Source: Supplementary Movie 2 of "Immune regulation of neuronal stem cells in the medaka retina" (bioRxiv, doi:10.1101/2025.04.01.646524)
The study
The authors use reporter lines, live imaging and mutants in medaka fish (Oryzias latipes) to ask whether and how microglia, the resident macrophages of the nervous system, interact with retinal stem cells. These stem cells sit in the ciliary marginal zone (CMZ), at the edge of the retina.

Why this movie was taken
It follows both cell types live in the retina of a double reporter fish, ccl25b::H2B-RFP, ccr9a::GFP; no injury or mutation is mentioned for it. The text describes two-photon imaging at hatching stage; live hatchlings were anaesthetised and mounted in agarose. Green: GFP in ccr9a-expressing cells, which the authors call microglia. Magenta: histone-tagged RFP made in nuclei of ccl25b-expressing stem cells; this protein is long-lived, so it can still be seen after a cell is taken up by another. Single panel, 17 frames, clock 00:00 to 02:40; its units are not stated (hours:minutes or minutes:seconds). Scale bar 10 µm.

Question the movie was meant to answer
How do the green cells behave over time in the CMZ region, and where is the magenta signal relative to them?

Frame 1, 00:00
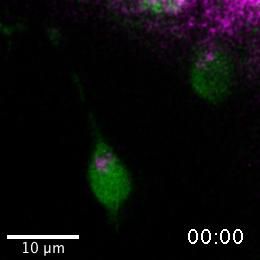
Microglia patrol the retina by extending and retracting processes, and they clear dying cells by engulfing them into phagosomes that fuse with lysosomes. Here they are filmed near the CMZ, whose stem cells supply new retinal cells as the fish grows. The two reporters also mark a chemokine pair: Ccl25 is the ligand of Ccr9, and in medaka gut Ccr9a-expressing T cells gather beside Ccl25-expressing cells (PMC8853713). Stem cells might attract ccr9a-expressing microglia in the same way, though this movie alone cannot test that. H2B-RFP acts as a tracer, because stable histone from a stem-cell nucleus should remain visible inside a cell that has eaten it.

At the start, one microglia lies apart from the stem-cell domain. Its compact, spindle-shaped body sends a thin process of roughly 10 µm toward the CMZ side and a short one the opposite way, a polarity that suits probing or migration. A separate, faint GFP patch lies beyond the long process's tip. The body already carries an RFP clump about 2 µm across, smaller than a whole nucleus and set where GFP is weaker, as expected for a phagosome holding nuclear debris; the uptake itself happened before filming, if so. A second, rounded GFP cell, here called the second microglia although ccr9a also marks T cells, sits against the RFP-rich domain with RFP specks on its facing side. These could be ingested material or stem-cell signal overlapping in depth. A third GFP-bright area overlaps RFP inside the domain, possibly another microglia within the niche.

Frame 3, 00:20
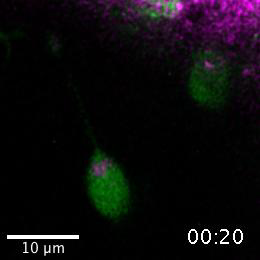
The isolated microglia withdraws its short process on the side away from the stem cells while keeping the long one toward the CMZ side, so it changes from bipolar to one-sided. The short process is gone by 00:10 and the rear is rounded; its actin-based cytoskeleton probably collapsed and returned material to the body. This is process remodelling rather than clear migration, since neighbouring structures shift by a similar micrometre or so. The long process stays about 10 µm long but looks fainter, either because it thins or because it leaves the focal plane.

Its RFP clump keeps its place near the process base, as expected for cargo inside the cell. In the rounded microglia, the bright RFP speck swings toward the flank and back by a micrometre or two. At 00:20 it lies in a GFP-poor zone bordered by faint GFP, which favours debris in a phagosome or vacuole, though overlap with stem-cell signal in depth remains possible. No new engulfment is visible.

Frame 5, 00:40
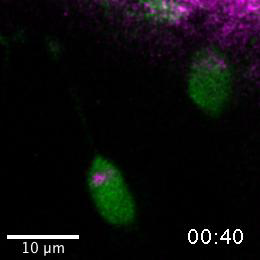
The isolated microglia keeps reshaping its body without travelling, so the earlier loss of its rear process was one step in a cycle rather than a settled one-sided polarity. At 00:30 it pushes a broad, blunt lobe about 2 µm out on the side away from the stem cells, lengthening the body from about 8 to 10.5 µm, then draws back only part of it by 00:40, when the body is still nearly 10 µm long. Actin-driven protrusion followed by actomyosin contraction would probably produce this. The body ends within about a micrometre of where it was, much of that shared by its neighbours, and the process toward the CMZ side persists, though faintly.

Throughout, the RFP clump stays near the process base, strengthening the case for internal cargo. It now looks denser, with a paler part alongside; the debris may be compacting, or simply turning into focus.

The second microglia shows a short taper away from the stem-cell domain while its GFP brightens by about a third, so the taper may be new growth or a fuller section of the cell entering the focal plane. Its RFP speck is lost at 00:30, and a speck appears at the flank by 00:40, so movement in depth and overlap with stem-cell signal both remain possible.

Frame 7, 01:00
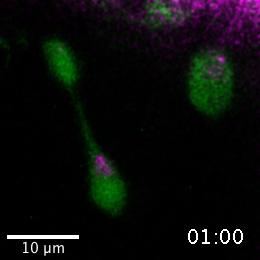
The isolated microglia now appears to shift cytoplasm into its leading process, changing from reshaping in place to what looks like the start of translocation. At 00:50 the process becomes traceable for about 15 µm, from the body to a faint GFP patch that has lain beyond its tip since the start. By 01:00 the process has thickened, and a GFP-filled swelling about 7 µm long occupies that site. Meanwhile the original body narrows and loses over a quarter of its GFP, and its rear advances by 1-2 µm, while the second microglia barely shifts sideways. Actomyosin contraction at the rear probably drives cytoplasm through the narrow neck. The swelling gains about twice the GFP the body loses in this plane, so transfer is unlikely to be the whole story: part of the swelling must have entered focus, or a second cell arrived there. The shrinking body and continuous neck still favour a connection.

The RFP clump moves about 1.5 µm to the neck and turns from crosswise to lengthwise, as internal cargo would if pulled forward with the cytoplasm. A tiny RFP speck lies at the swelling's far pole, where the faint patch had some too.

The second microglia loses its taper and rounds up. GFP now flanks a dim RFP zone with a bright speck at its edge, strengthening the case for a debris-filled vacuole.

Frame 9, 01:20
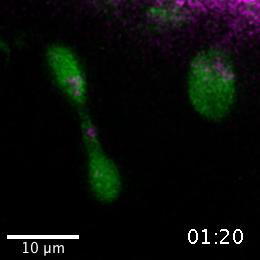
The isolated microglia is moving its contents through the narrow neck into its leading end, and most of its swallowed cargo now goes with them. At 01:10 a GFP-filled bolus about 6 µm long occupies the neck, with the RFP clump stretched lengthwise behind it; the stretch between bolus and swelling is only a faint thread. By 01:20 the neck is bridged again and the clump is gone from the old body. About three quarters of the RFP now lies as a clump in the near end of the leading swelling, and one speck about 1 µm across sits in the neck, with only a faint trace left behind. The total RFP in the pieces is about four fifths of what the clump held, as expected if one cargo load was divided rather than new cargo coming into focus. This suggests that the clump was several phagosomes, or one that broke up. It also shows that the two bodies were very probably continuous at this moment.

The swelling enlarges and the rear advances about 2 µm, but the front tip does not, so the cell shortens. Rear contraction is probably driving the flow.

In the second microglia, RFP specks redistribute within a nearly steady outline, staying on the side facing the stem cells. This favours mobile internal debris over fixed overlap.

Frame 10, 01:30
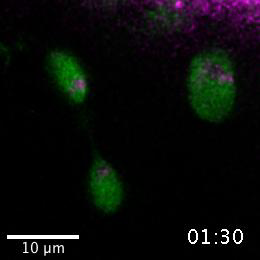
The isolated microglia's forward flow stops and partly reverses: the neck empties and its contents settle into two lobes. Much of the neck's GFP has drained, leaving a faint, incompletely resolved thread and a taper on the old body. The old body's far end moves back about 1.5 µm from the stem-cell side, while the second microglia barely shifts. The neck's RFP speck is gone, and a patch holding about the same amount of RFP sits in a GFP-poor pocket at the old body's neck end, 5-6 µm back. This cargo probably returned with the cytoplasm as the neck narrowed, though new material could have come into focus. The old body gains no GFP, so not all of the neck's cytoplasm need have gone there.

The cargo is now split about three to one: the leading lobe keeps the larger share as a more compact RFP clump. This fits incomplete translocation, or sharing of phagosomes between daughters late in division; but no chromosomes are labelled in the microglia and separation is unproven. Two cells that merely touch would explain the passage of cargo less well.

The second microglia still holds RFP in a GFP-poor, GFP-bordered zone, consistent with a vacuole.

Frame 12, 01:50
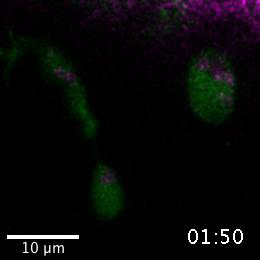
The leading lobe now behaves like a motile microglia in its own right, extending at both ends while the old body stays compact. Their link fades almost completely by 01:40, when both lobes are still ovoid. By 01:50 the leading lobe has narrowed and stretched about 5 µm back toward the old body, and a faint arched process joins it to a branched tip on the far side. Actin-driven protrusion probably redistributes cytoplasm into these extensions. The branches were already faintly present, so the arch could also have come into focus or belong to a neighbour.

The lobe also loses more than half of its GFP and RFP in this plane within this step, against about a quarter of the GFP in the other two cells. Part of the lobe has therefore probably moved out of the focal plane, so the thin shape may be only a slice of a bulkier cell.

The independent movement fits sisters parting after division, but also a stretched cell with a thin tether, since a trace of thread remains. Each lobe keeps RFP; the leading lobe's clump becomes two adjacent specks about 2 µm farther from the old body, as cargo would if carried and separated, though some may have left focus.

In the second microglia, an additional RFP patch appears deeper along the flank within an almost steady outline, consistent with mobile phagosomes.

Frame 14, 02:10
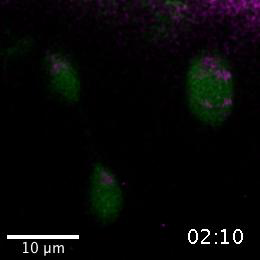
The leading lobe gives up the extensions it had just made, so its stretch was a brief excursion rather than the start of migration in this plane. By 02:00 its end facing the old body has withdrawn 5-6 µm and the arch is gone, leaving a compact ovoid about 8 µm long that keeps its shape but dims further by 02:10. Actomyosin contraction may have pulled the processes in. Yet the lobe stays about as dim as when it was stretched instead of regaining its earlier brightness, so the material did not simply flow back into view; much of the lobe may lie out of focus, with bleaching adding to the loss. The gap between the lobes reaches about 9 µm, with at most a trace of thread; both bodies have dimmed, so a fine tether would now be hard to see and the fading does not prove two cells.

Each lobe keeps its RFP: the leading lobe's gathers at the pole away from the old body, and the old body's briefly spreads crosswise before compacting again.

In the second microglia, RFP specks now sit on both sides of a smooth GFP-rich zone. Two on the side away from the stem cells lie about 2 µm apart at 02:00 and nearly 3 µm apart at 02:10. Their persistence there supports internal cargo. The smooth zone may be the nucleus, which free GFP can enter, with phagosomes around it.

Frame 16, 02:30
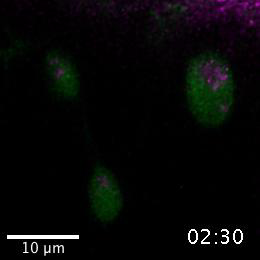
The second microglia is gathering its RFP-labelled cargo on the side facing the stem cells, probably as motors carry phagosomes along microtubules and let them cluster or fuse. Two separate patches there become one uneven cluster by 02:20, partly ring-like, and it spans about 4 µm by 02:30. The two specks on the far side move apart, from nearly 3 to just over 4 µm, then one disappears, perhaps leaving focus. The outline hardly changes and GFP surrounds the cluster, so rearranged internal debris fits better than a fresh meal. The cluster now dips into the smooth GFP-rich zone, so my nuclear reading is less secure unless the nucleus moved or lies at another depth.

The leading lobe and old body stay compact. The lobe's RFP resolves into two specks, one of them slightly farther inside it, with GFP around them. A very faint GFP thread reappears between the bodies, so a persistent tether, or one cell's process touching the other, remains possible.

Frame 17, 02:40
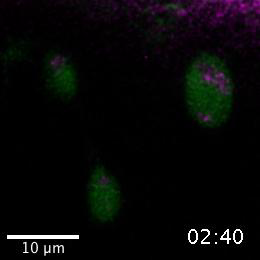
The second microglia rearranges its RFP-labelled cargo again while its body stays in place. The cluster facing the stem cells flattens into an oblique band about 6 µm long, draped along the edge of the smooth GFP-rich zone. The flank speck disappears, and a brighter patch lies near the far pole, almost 3 µm away. One phagosome may have moved there, or different cargo may have entered focus. Because the band now skirts the smooth zone, the nuclear reading regains support, though without a nuclear marker in microglia it stays a guess.

The leading lobe's two specks become one patch at its outer pole, by clustering or overlap. The old body keeps its dimmer RFP and a short taper, but no continuous thread is visible, so one cell or two remains unresolved.

A GFP strand persists inside the stem-cell border beside RFP, possibly part of another microglia in the niche. GFP has overlapped RFP there since the start and is now several times dimmer. The stem-cell RFP in view has also dimmed by more than half, so bleaching, a slow change of depth or both run through the movie. Overall, it shows remodelling cells with persistent, mobile RFP cargo, but no clear uptake; ingestion probably preceded filming.

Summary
Microglia remodel through actin-based protrusion and contraction, and clear dying cells into phagosomes. Stable H2B-RFP from stem-cell nuclei can therefore mark what they have eaten. At 00:00 an isolated ccr9a::GFP microglia already carries an RFP clump and sends a process of about 10 µm toward the CMZ side. It retracts its rear process by 00:10 and pushes out a blunt lobe at 00:30. At 00:50 the process is traceable to a faint GFP patch present since the start, where a swelling stands at 01:00. From 01:00 to 01:20, GFP-filled cytoplasm and most of the RFP cargo appear to pass through a narrow neck into that swelling. By 01:30 two bodies, sharing the RFP about three to one, are joined by at most a thread. The leading body stretches at 01:50, losing over half its signal in this plane, then looks compact but stays dim; the two end about 9 µm apart. I cannot tell whether they are finally one cell or two. The second, rounded cell stays beside the stem-cell domain while its RFP-labelled cargo redistributes, most clearly from 01:30 to 02:40. I saw no engulfment.

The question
The movie answers it partly. The microglia are dynamic but travel little: one remodels, apparently into two bodies (00:40 to 01:30), while the other stays near the stem-cell domain. The authors' caption likewise describes mobile and static microglia and a static immune cell, all with RFP-positive phagosomes. RFP lies in the stem-cell domain and as small clumps within the microglial outlines; some GFP also overlaps RFP inside the domain. In the isolated cell, clumps far from that domain at 00:00, 00:40 and 01:30 argue against overlap with stem cells. In the second cell, specks persist in GFP-poor zones and on both sides of the body at 02:10 and 02:40. Both patterns support ingested stem-cell material, though a single plane cannot prove it. The movie does not show uptake, whether the eaten cells were dying or alive, or attraction through Ccl25.

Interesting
1. One microglia apparently becomes two RFP-carrying bodies. This could be division with cargo shared between daughters, or a stretched cell that moved contents between lobes; a second cell entering focus is less likely to be the whole explanation. As the clump leaves the old body, about four fifths of its RFP reappears ahead, mostly in the leading lobe, so I am fairly confident that cargo crossed the neck. I am less sure how much cytoplasm did, because the lobe gains about twice the GFP the body loses, and not confident that the cell divided. Volumetric imaging with a microglial nuclear and membrane marker would decide.

2. The RFP cargo stays visible while changing shape and position. Phagosomes may be moving, splitting, clustering or fusing, with histone degraded slowly. I am fairly confident that it is internal, but less so about fusion, since focus changes look similar. Lysosomal and phagosomal markers, with microtubule disruption, would test this.

3. The second cell lengthens from about 7.5 to 10 µm as more RFP becomes visible, without leaving the niche edge. It may be a cargo-loaded cell that stays to clear debris. However, its GFP doubles by 01:10 and then falls by about a third while the stem-cell RFP dims, so a slow shift in depth, with some bleaching, is at least as good an explanation. My confidence is low, also because ccr9a marks T cells in medaka gut (PMC8853713), though RFP cargo argues for a phagocyte. Longer three-dimensional tracking could relate cargo volume to motility, and ccr9a mutants could test whether this receptor keeps it there.

